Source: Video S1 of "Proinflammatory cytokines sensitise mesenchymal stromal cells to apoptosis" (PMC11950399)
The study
The authors grow human mesenchymal stromal cells (MSCs), adherent cells studied as a therapy for inflammatory disease, and test how they respond to different cell-death stimuli and whether prior exposure to inflammatory cytokines alters this.

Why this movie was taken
It shows parental MSCs, which still have the mitochondrial effector proteins BAK and BAX; a companion movie shows MSCs lacking both under the same kind of treatment. The cells are in a chamber slide in medium containing a cocktail of BH3-mimetic drugs, small molecules that inhibit pro-survival BCL-2 family proteins. The dose used for imaging is not stated. Single panel, greyscale transmitted-light view with no fluorescent marker visible; imaged with a 63x objective on a spinning disk confocal microscope at 37 °C. The printed clock runs from 0 to 240 min over 81 frames, so about 3 min per frame if evenly spaced. A scale bar is drawn but its length is not given.

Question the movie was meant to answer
What happens, if anything, to the shape and surface of a parental MSC during 4 h in the drugs, and when?

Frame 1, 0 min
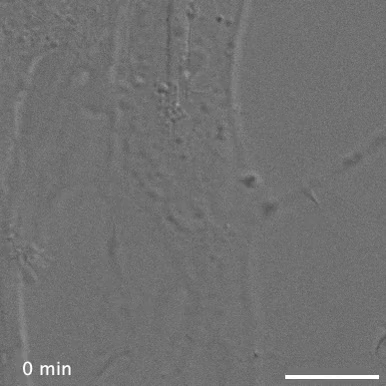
Mesenchymal stromal cells live stuck to their substrate, held flat by integrin adhesions and tensioned actin bundles, and their survival depends on a balance among BCL-2 family proteins at the mitochondria. Pro-survival members such as BCL-2, BCL-XL and MCL-1 normally hold BAK and BAX in check, directly and by sequestering BH3-only proteins. BH3-mimetics occupy the groove that does this. In other cells, freed BAK and BAX then permeabilise the mitochondrial outer membrane, cytochrome c escapes, and caspases dismantle the cell; caspase-cleaved ROCK1 drives the actomyosin contraction behind blebbing. These parental cells keep both effectors, so the movie asks whether that route can run here, and how soon it reaches the cell surface.

At the start the cells look intact. The central MSC is long and so thinly spread that its lower part barely refracts light, with smooth, nearly straight margins that suggest it is still adherent and under tension. Granules and vesicles cluster in its thicker upper region, probably near the nucleus, beside straight ridges that may be actin bundles or folds. A neighbour borders it, with a small ruffled or finger-like patch at its far margin. Neither cell shows rounding or widespread blebbing. Mitochondrial state cannot be read without a marker, so early BAK/BAX activation would be invisible.

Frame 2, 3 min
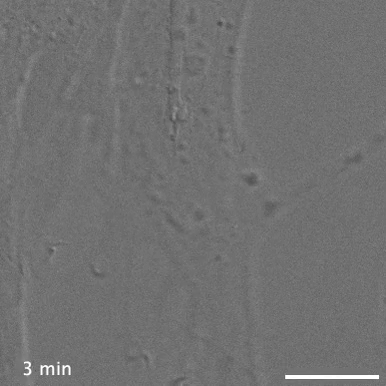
The MSCs are still behaving like living, well-attached cells: their outlines hold while their interior and surface keep moving. In the central cell, the paired straight ridges have lengthened along the cell axis, and the knobbly cluster that sat at their end has gone forward with the tip and become tighter. Vesicles right beside the ridges have moved much less. This looks like a thin process or surface fold advancing over the cell with a ruffling tip, rather than granules being carried along a track, though the view cannot say which cell owns it or whether it lies above or below.

The finger-like patch at the neighbour's far margin has gone within 3 min, and a few small curved ridges now lie over the thin sheets of cytoplasm. Actin-driven ruffles can form and collapse this fast, so this is probably ordinary membrane activity, but loose material drifting over the cells could look similar. None of these features is a rounded, swelling bleb.

The long margins remain smooth and nearly in place, so adhesion and tension appear intact. If BAK and BAX are already being released, the consequences have not reached cell shape.

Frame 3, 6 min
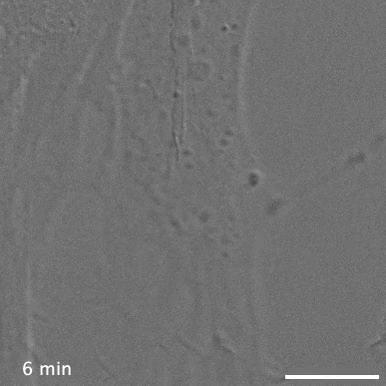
The MSCs remain spread and under tension, and their surface and contents are still being rearranged. In the central cell, the paired ridges have advanced a little more and are now two thin, nearly parallel lines without a knobbly tip, with one distinct dark granule on or beneath them. Vesicles beside them have crept the same way, but less. Vesicles toward the cell's outer margin and in its middle region are also easier to make out, but a slight focus change could sharpen them, so I would not read this as new vacuoles forming.

The curved ridges over the thin cytoplasm have gone and others have appeared elsewhere. One, beyond the central cell's margin, lies where one lay at 0 min, which fits the ruffling edge of another, nearly invisible cell better than drifting material. In the study's companion movie, MSCs lacking BAK and BAX make similar short-lived ridges while staying spread, so the ridges need not be a sign of dying.

The long margins keep their course, with no rounding, retraction or blebs. Six minutes in, there is still no visible sign of caspase-driven contraction, though BAK and BAX could already be changing unseen.

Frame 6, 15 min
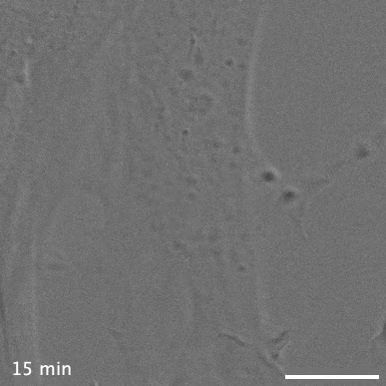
The central MSC is now reorganising its interior while staying spread. Its granules and larger vesicles crept slightly along the cell's long axis until 12 min, then slid together by 15 min toward its thin lower part, farther in those 3 min than in the previous 12. The side margin and the rounded bodies beside it did not make this lengthwise jump, so stage drift alone cannot explain it.

The paired ridges did the opposite. They kept lengthening until 12 min, with a knobbly tip that re-formed by 9 min, and then all but vanished as the contents slid, leaving only a short remnant in the upper region. A thin process or fold probably pulled back or flattened. My guess is that tension along this axis was released and the cytoplasm shifted with it, though a focus change could hide the ridges.

Short spiky extensions now show near the bodies beyond the margin and at the lower edge, possibly thin protrusions or retraction fibres. The cell has not rounded or begun widespread blebbing, so I would not attribute these changes to caspases.

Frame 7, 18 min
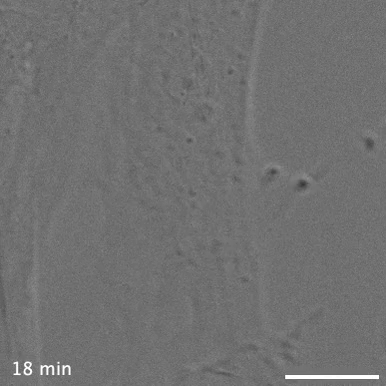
The central MSC's contents are still sliding along its long axis, but more slowly. Granules and vesicles from the upper region to the thin lower part have shifted the same way again, by broadly similar amounts, about a third as far as in the previous 3 min. This looks more like bulk movement of the cytoplasm than separate motor-driven trips, perhaps sustained by actomyosin tension.

The rounded bodies outside the margin sit on a thin, straight strand that leaves the cell where its margin is drawn to a point, so they are probably swellings or vesicles on a process rather than loose debris. Both moved outward along that line, against the movement of the cytoplasm, and the outer one moved farther, which suggests membrane travelling along the strand.

Most spiky extensions around the bodies have gone, while the streaks at the lower edge have spread into a fan in the same place. That favours protrusions or folds at the edge of a thin cell over drifting material.

The side margin remains smooth and almost in place, apart from fading beside the bodies. The cell is neither rounding nor blebbing, so caspase-driven contraction is still not apparent.

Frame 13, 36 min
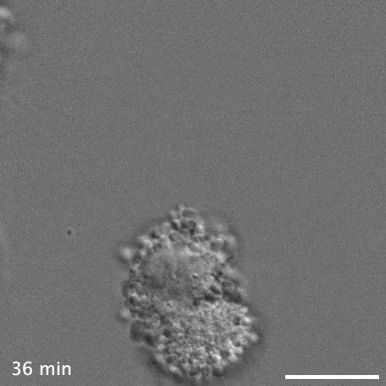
The MSCs have now switched from spread to contracting and blebbing, one after another, as expected if BAK and BAX have opened mitochondria and caspases are driving actomyosin contraction, though no marker here confirms either step. A cell from beyond the lower edge goes first: its granular, compact body appears by 21 min and is covered in swollen, radial blebs by 24 min. The fan of streaks at the lower edge at 15–18 min was probably this cell's margin, already ruffling or starting to retract.

The central MSC stays flat until 27 min, then by 30 min has collapsed into a rounded body against that cell, trailing a tapered tail. A seam crosses that image exactly where the tail stops, so the gap below the tail need not be a break in the cell; the two parts may have been recorded at slightly different moments of one fast collapse. The tail has gone by 33 min, when blebs ring the body. The left neighbour retracts between 30 and 36 min, leaving only blurred blebs in the upper corner.

Each commits abruptly at its own time, probably reflecting different apoptotic thresholds. The first cell's surface becomes finely knobbly, perhaps early fragmentation.

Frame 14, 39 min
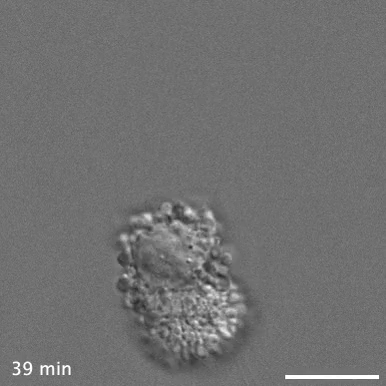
The two MSCs are still actively blebbing, and they stay pressed together as rounded bodies rather than breaking apart. On the central cell, the clump of blebs at its far tip has gone and a more even rim of rounded blebs has taken its place. Turnover within 3 min suggests that the cortex is still contracting and its membrane still holds pressure, which in other apoptotic cells depends on ROCK-driven actomyosin and remaining ATP. Inside this rim, a smooth, oval region has become clearer. It may be the nucleus or organelle-poor cytoplasm, with granules pushed aside, though a focus change could also reveal it.

The first cell to die now shows distinct knobs, radially elongated along its free margin, but remains one body, which weakens my early-fragmentation reading at 36 min. The pair has shifted together, probably because adhesion is weak, although stage drift would look the same. The left neighbour's blebs have left the field in that direction, so their loss says little about its fate.

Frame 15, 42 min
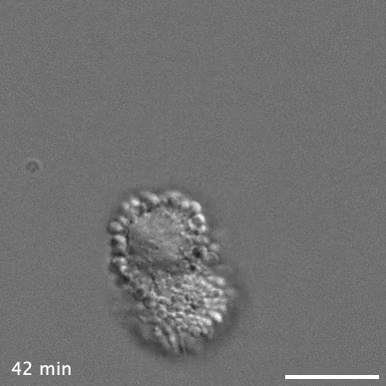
The central MSC is still blebbing as one body, and the first cell to die is now changing at its base. The central cell's rim has become a more regular chain of rounded blebs, some of them clear and thin-rimmed as if filled with fluid cytosol and few organelles. Its smooth oval interior has moved with the cell and kept its place inside the rim, so it is probably a real compartment rather than a focus effect, though nucleus and organelle-poor cytoplasm remain indistinguishable.

The first cell keeps its knobs, but along its far lower margin several have given way to thin, nearly parallel strands. The pair has shifted away from that side, so these could be retraction fibres stretched from remaining adhesions; drawn-out blebs or early apoptotic protrusions would look similar.

Neither cell has visibly broken up. A small round body now lies well away from them, but its origin is unseen, so I would not count it as a shed fragment.

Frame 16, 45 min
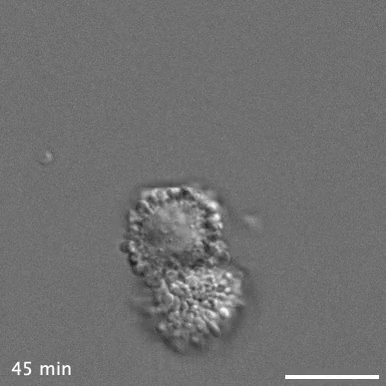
Both MSCs are still remodelling their surfaces without breaking apart. On the central cell, the chain of large, separate blebs has become a tighter rim of smaller, crowded lobes, and one of the clear, thin-rimmed blebs is no longer recognisable. Blebs have probably been pulled back or replaced as actomyosin reassembles beneath them, though a different focal plane could make them look smaller. The abruptly straight far edge may be an image seam, so I would not read it as cell shape. The smooth interior persists but is more mottled, which cannot be assigned to chromatin condensation without a nuclear marker.

On the first cell, the knobs are now longer, more leaf-like and radial, and most of the basal strands have given way to lobes. That favours drawn-out blebs over retraction fibres.

The distant small body moved roughly with the pair, so stage drift or flow now explains their shift better than weakened adhesion. Another blurred body has appeared beside the central cell, but its release was not seen.

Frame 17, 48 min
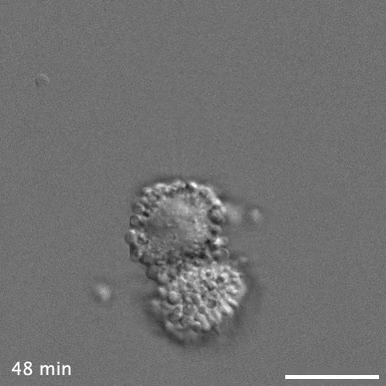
Both MSCs are still cycling their blebs, about 20 min after the central cell collapsed, so their membranes probably still hold pressure and their cortices still contract. On the first cell to die, many of the long, leaf-like knobs have become shorter, rounder and tightly packed, with elongated ones persisting mainly along its free lower margin. Such a quick change back suggests that these were pliable blebs rather than stable apoptotic protrusions, although a different focal plane could show them end-on.

The central cell again carries a few larger, clear, thin-rimmed blebs along its flanks, and its interior looks smoother, so the mottling at 45 min was probably not lasting chromatin change.

More blurred, out-of-focus bodies now lie beside both cells. They may be shed apoptotic bodies, but no release is visible and both main bodies remain whole. The distant small body, if the same one, has moved far while the pair barely shifted, so it is probably floating freely and was a poor guide to stage drift.

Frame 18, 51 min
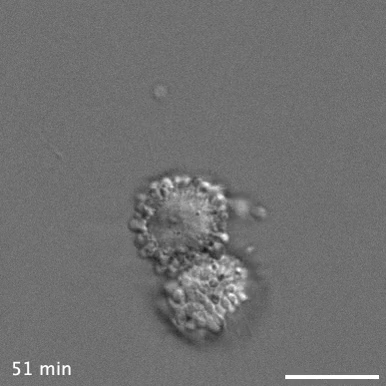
The first cell to die is now changing more than the central MSC. Over its lower half, the separate, tightly packed knobs have given way to broader, flattened lobes divided by long ridges, while distinct knobs persist on its opposite flank. Neighbouring blebs may be pressing together or being pulled back as the cortex beneath them reorganises, though the cell could also have rolled or shifted in focus. The body remains whole, so this is not visible fragmentation.

The central MSC keeps blebbing: its clear, thin-rimmed blebs have been replaced by a more even ring of small lobes around the smooth interior. Fine radial texture now joins part of that interior to the rim, perhaps cytoplasm drawn toward the bleb bases, but no marker identifies it.

The two blurred bodies beside this cell have stayed close to it, while more distant ones come and go. They are therefore probably tethered or loosely stuck, which makes shed or still-attached blebs plausible, though their release remains unseen.

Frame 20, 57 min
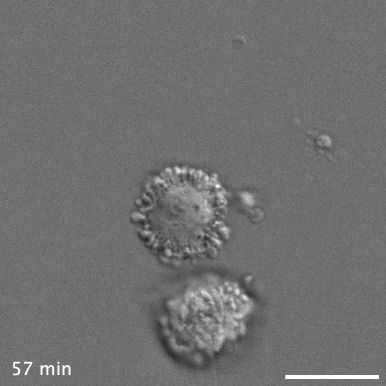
The two MSCs have now come apart. They were still touching at 54 min, but by 57 min a clear gap lies between them. The central cell barely moved while the first cell to die shifted away, so stage drift cannot explain the separation. Their contact was probably weak, with few adhesions left on the shifting cell, though whether contraction or flow moved it is unclear.

The central MSC now shows blebs around its whole rim, including the former contact side, and many are short, radial lobes. One large bleb on its free flank has persisted since 51 min, so not every bleb is being replaced within 3 min; cortical recoil may be slowing locally.

The first cell's broad lobes and ridges have given way to a finer, blurred texture, perhaps because it rolled or lifted out of focus. A small body moved with it, while the two blurred bodies stayed beside the central cell, supporting local attachment. Neither main body has visibly fragmented.

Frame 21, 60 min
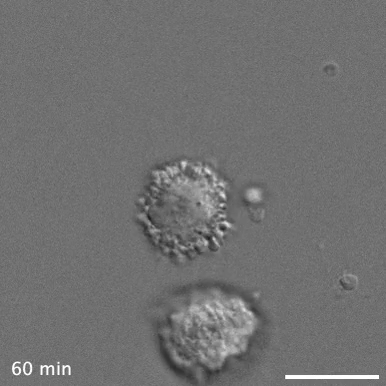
The two MSCs are still moving apart while both remain whole. The first cell to die has shifted farther from the central cell, carrying its small attached body with it, whereas the central cell has moved only slightly the other way. The first cell is therefore probably barely anchored. Its individual knobs are harder to separate, but the whole cell is blurrier, so lifting out of focus explains this better than an end to blebbing.

The central MSC is still remodelling its surface. Many short radial lobes have become smaller and less regular, while a few distinct, thin-rimmed blebs stand out on the flank facing the two loose bodies. The large bleb on the opposite flank, which I took as evidence of slowing recoil, is now smaller and angular. That weakens the slowing idea and suggests the cortex there can still remodel.

The smooth interior keeps its place and a dark granule. The two loose bodies remain nearby, but the haze linking them to the cell has cleared, making a tether less certain.

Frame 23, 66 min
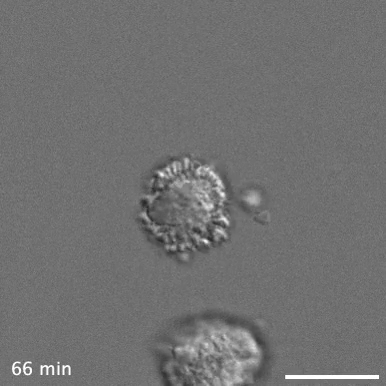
The central MSC is still remodelling its cortex about 36 min after collapsing, while the first cell to die keeps moving away. On the central cell, the irregular small lobes and clear blebs become coarser radial ridges, strongest along the lower rim at 63 min. By 66 min a comb of narrow radial lobes lines the opposite rim, and a small blurred bleb has appeared at the lower tip. Actomyosin is probably still gathering the surface between bleb bases, though focus affects how separate the lobes look.

The smooth interior now has a longer, sharper curved border on one side and a coarser texture on the other. This could be a nuclear edge with organelles or surface blebs overlying the rest, but no marker settles it.

The first cell drifts steadily while its companion stays put, supporting poor anchorage; its lower part leaves the field, so its integrity can no longer be judged. Of the two loose bodies, one holds its place while the other edges away and turns angular, suggesting it is deformable or rotating. Neither is clearly tethered.

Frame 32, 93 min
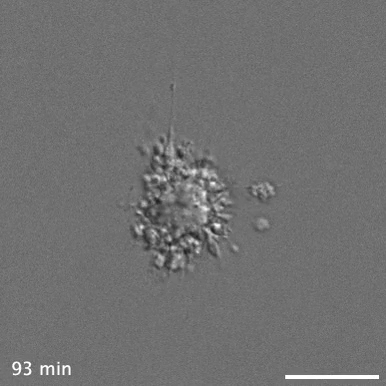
The central MSC has moved from cycling blebs to longer-lived protrusions. Its crowded rim opens into separate, stalked lobes, and a spindle-shaped one on the lower flank keeps its form from about 75 to 93 min, so cortical recoil has probably slowed at last.

By 75 min the opposite end sends out a thin spike, which grows fast at first and then more slowly into a long thread with a small knob at its tip. The tip advances while the cell body stays put, which argues against a retraction fibre. It resembles the apoptopodia or microtubule spikes of other apoptotic cells, but its core is unmarked.

The smooth interior loses its sharp border beneath coarser texture, so its identity is still open. The upper loose body resolves into a knobbly cluster with fine threads, one reaching toward the cell, which revives the tether idea, though focus may simply have revealed it. A small body now lies just off the lower flank, possibly still attached, but the main body has not broken apart. The first cell has left the field.

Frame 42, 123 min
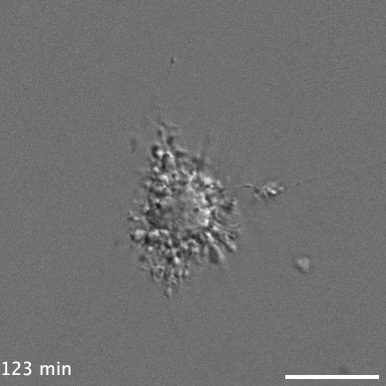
The central MSC is now drawing its surface out into long protrusions, a later stage of apoptotic disassembly than blebbing. Its lower end spreads into a loose, knobbly tuft, and several radial lobes on the lower flank lengthen and keep their form, so cortical recoil has probably largely ceased there. The small body off that flank is no longer separate from these lobes, so it was probably attached.

The upper loose body holds its place and stretches into a spindle, with a thread reaching the cell and a longer, beaded one extending outward. This resembles the beaded apoptopodia described in apoptotic monocytes (PMC4490561). The lower body stays until about 108 min, then moves away with increasing speed; a faint line joins it to the cell around 117 min but is gone by 123 min, suggesting a tether that stretched and broke. My 66 min doubt about tethering now looks wrong for the upper body and probably for the lower.

The opposite thread's tip creeps outward until about 114 min and then stalls, while its shaft fades, through thinning or focus. Growth there has probably ended, even though the tip stays anchored or supported. The smooth interior and main body persist.

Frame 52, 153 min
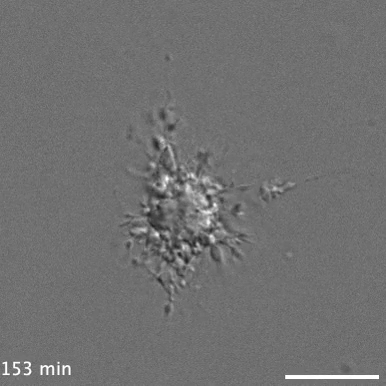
The central MSC is now spreading its surface into strings and stalked lobes at both ends, so disassembly continues without the main body splitting. At the end nearest the long thread, a cluster of small lobes moves steadily outward and spaces out, while a loop-shaped lobe at its base lengthens. At the opposite end, the tuft draws into a narrow string tipped by a knob, advancing mainly before about 138 min and then stalling. Some lower-flank lobes sharpen into slender spikes, while one broad spindle keeps its form. This lasting shape fits weak cortical recoil, and resembles beaded apoptopodia in other cells; microtubule support or passive stretching could each contribute.

A lobe on the flank facing the spindle-shaped satellite looks stalked at 144 min but isolated by 153 min, perhaps as its neck thins, though focus could hide it. The satellite edges outward as its link fades in and out, so a break is unproven. The old thread's tip barely advances. The interior is less distinct beneath coarse texture. The lower loose body has gone by 129 min, but its destination is unseen.

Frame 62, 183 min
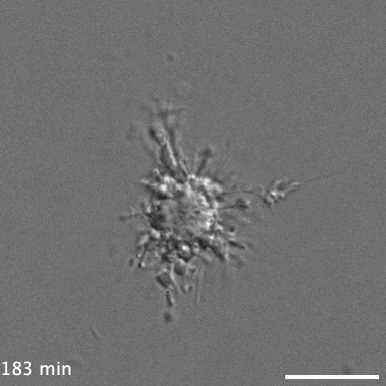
The central MSC is still sorting its surface into stalked lobes, but more slowly, and its main body remains whole. The lobe facing the satellite, which I suggested was being isolated as its neck thinned, has a clear stalk by 174 min, so it had not detached; focus probably hid the connection. The satellite's link is also distinct around 168 min, though faint again by 183 min, so it is probably still tethered as it edges outward and opens into a looser cluster.

At the end near the old thread, the loop-shaped lobe lengthens beside a second slender stalk, while the lobes beyond them blur together without advancing much. At the opposite end, smooth, larger lobes form from about 159 min, perhaps by small lobes merging or taking up fluid, and the string's end knob creeps outward again. A thin, straight spike appears nearby by 168 min. Such rods suit microtubule support or stretched membrane. The body shows no ballooning that would suggest lytic swelling.

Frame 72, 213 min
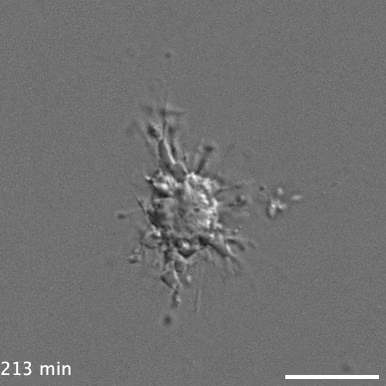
The central MSC's main body is now nearly static, while its outlying satellite loosens into what look like small apoptotic bodies. A rounded piece stands beside the cluster by about 195 min, the cluster's outward arm rounds up into another by 207 min, and by 213 min the pieces are spread out and the cluster has slipped slightly sideways while the cell holds still. The outer string has faded to specks. The thread from the cell still points to the cluster at 210 min and ends in a small knob, which keeps its place at 213 min although the thread is faint. The satellite is therefore fragmenting but probably still tethered. In apoptotic monocytes, beads shear off such strings as apoptotic bodies (PMC4490561).

Elsewhere, most stalked lobes, the string's end knob and the straight rod persist, consistent with little remaining contractile activity. On the lower flanks, a few thin spikes lose their straight form and neighbouring lobes broaden into flattened, web-like shapes, perhaps as internal support fails or membranes settle together. The main body neither splits nor balloons, so disassembly appears confined to the periphery, but membrane permeability cannot be judged without a dye.

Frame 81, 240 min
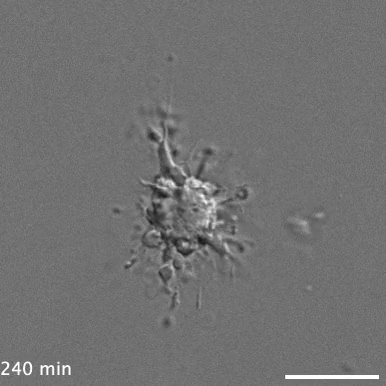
The central MSC has now lost its satellite cluster, while its main body stays whole. The cluster holds its place until 231 min, with the thread and its small end knob still pointing to it, then jumps outward by 234 min, when a bare thread remains on the cell, and is blurred by 240 min. This looks like a last tether giving way near that knob and apoptotic bodies floating off. The neighbouring stalked lobe swings sideways but stays attached, and its head rounds into a clear-centred bleb, though focus may contribute.

The lower flanks hardly change. A clear, rounded bleb close to the body keeps its place, and faint, thin-walled vesicles appear beside the tuft by 234 min. These may be membrane swelling locally as water enters, or out-of-focus vesicles resting there.

Over 4 h, these BAK/BAX-bearing MSCs collapsed within about 36 min, then blebbed and extended strings and lobes, an apoptosis-like sequence with no lytic ballooning. In the companion movie, MSCs lacking both effectors stay spread and ruffling for 4 h under the same kind of treatment, so the sequence very probably needs BAK or BAX; caspase activity and membrane integrity still need markers.

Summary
In a living MSC, pro-survival BCL-2 proteins restrain BAK and BAX. BH3-mimetics block that restraint, and in other cells mitochondrial permeabilisation and caspase activation follow. Neither step is marked here, so only the surface consequences can be followed. The MSCs stay flat, adherent and unblebbed through 18 min, although the central cell's cytoplasm slides lengthwise at 12–18 min. Three cells then collapse in turn: one entering from the lower edge by 21–24 min, the central MSC between 27 and 30 min, and the left neighbour between 30 and 36 min.

The central cell's blebs turn over every few minutes until about 60 min, implying an active cortex and a membrane that holds pressure, and change more slowly from about 63 min. Between 72 and about 114 min a thread grows out by roughly the length of the scale bar and then stalls, while lobes keep their form, probably because contractility is fading. By 153 min the cell bears strings and stalked lobes. Its satellite cluster loosens from about 195 min and leaves after 231 min, while the main body remains whole at 240 min.

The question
The movie answers clearly for visible shape and surface. The central MSC loses its spread form abruptly between 27 and 30 min, and blebs ring it by 33 min; compare 0 and 36 min. Blebs cycle fast at 36–60 min (see 51 min): views of its surface 3 min apart correlate at only about 0.3–0.6. This rises to 0.7 at 66–72 min and about 0.87 by 93 min, as long-lived protrusions take over, and at 240 min a whole, shrunken-looking body carries stalked lobes and threads. This is apoptosis-like, without whole-cell ballooning.

The mechanism is answered only in part. In the companion movie, MSCs lacking BAK and BAX stay spread, ruffling and unblebbed for 4 h, which supports a need for BAK or BAX. In another of the study's movies, drug-treated bone marrow MSCs that collapse and bleb in the same way bind annexin V, clearly by about 40 min, as apoptotic cells do. Caspase activity and membrane permeability remain unmeasured here. Only one cell is followed throughout, and the delay from drug addition to clock zero is not given.

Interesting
First, the central cell's contents slide together some 10–15 min before it collapses, mostly in one 3 min step, as a ridge along the same axis disappears. The step is larger than any seen in two granule clusters tracked for about 40 min in the companion movie, if the scale bars match. This could be an early loss or imbalance of actomyosin tension, but it is one event in one cell and my confidence is low. Labelled actin, mitochondria and a caspase reporter, with untreated controls, would show what precedes what.

Second, bleb cycling gives way to a growing thread and stiff, stalked lobes. The change is clear and gradual, but its cause is uncertain: falling ROCK activity or ATP, or microtubules taking over. Imaging myosin, tubulin and ATP, with ROCK inhibitor or nocodazole added at about 60 min, would separate these.

Third, the satellite stays near the cell for about three hours, with threads intermittently visible from about 87 min, before departing. Tethers probably delay release of apoptotic bodies, which might affect their uptake by phagocytes. I am moderately confident of a tether, less so of how it broke. Other adherent cells given BH3-mimetics also leave a thin membrane footprint on the substrate as they retract (PMC12528690); none is visible here, but this focal plane could miss it. A membrane dye with z-stacks would test both, while annexin V, a viability dye and added macrophages would test permeability and uptake.

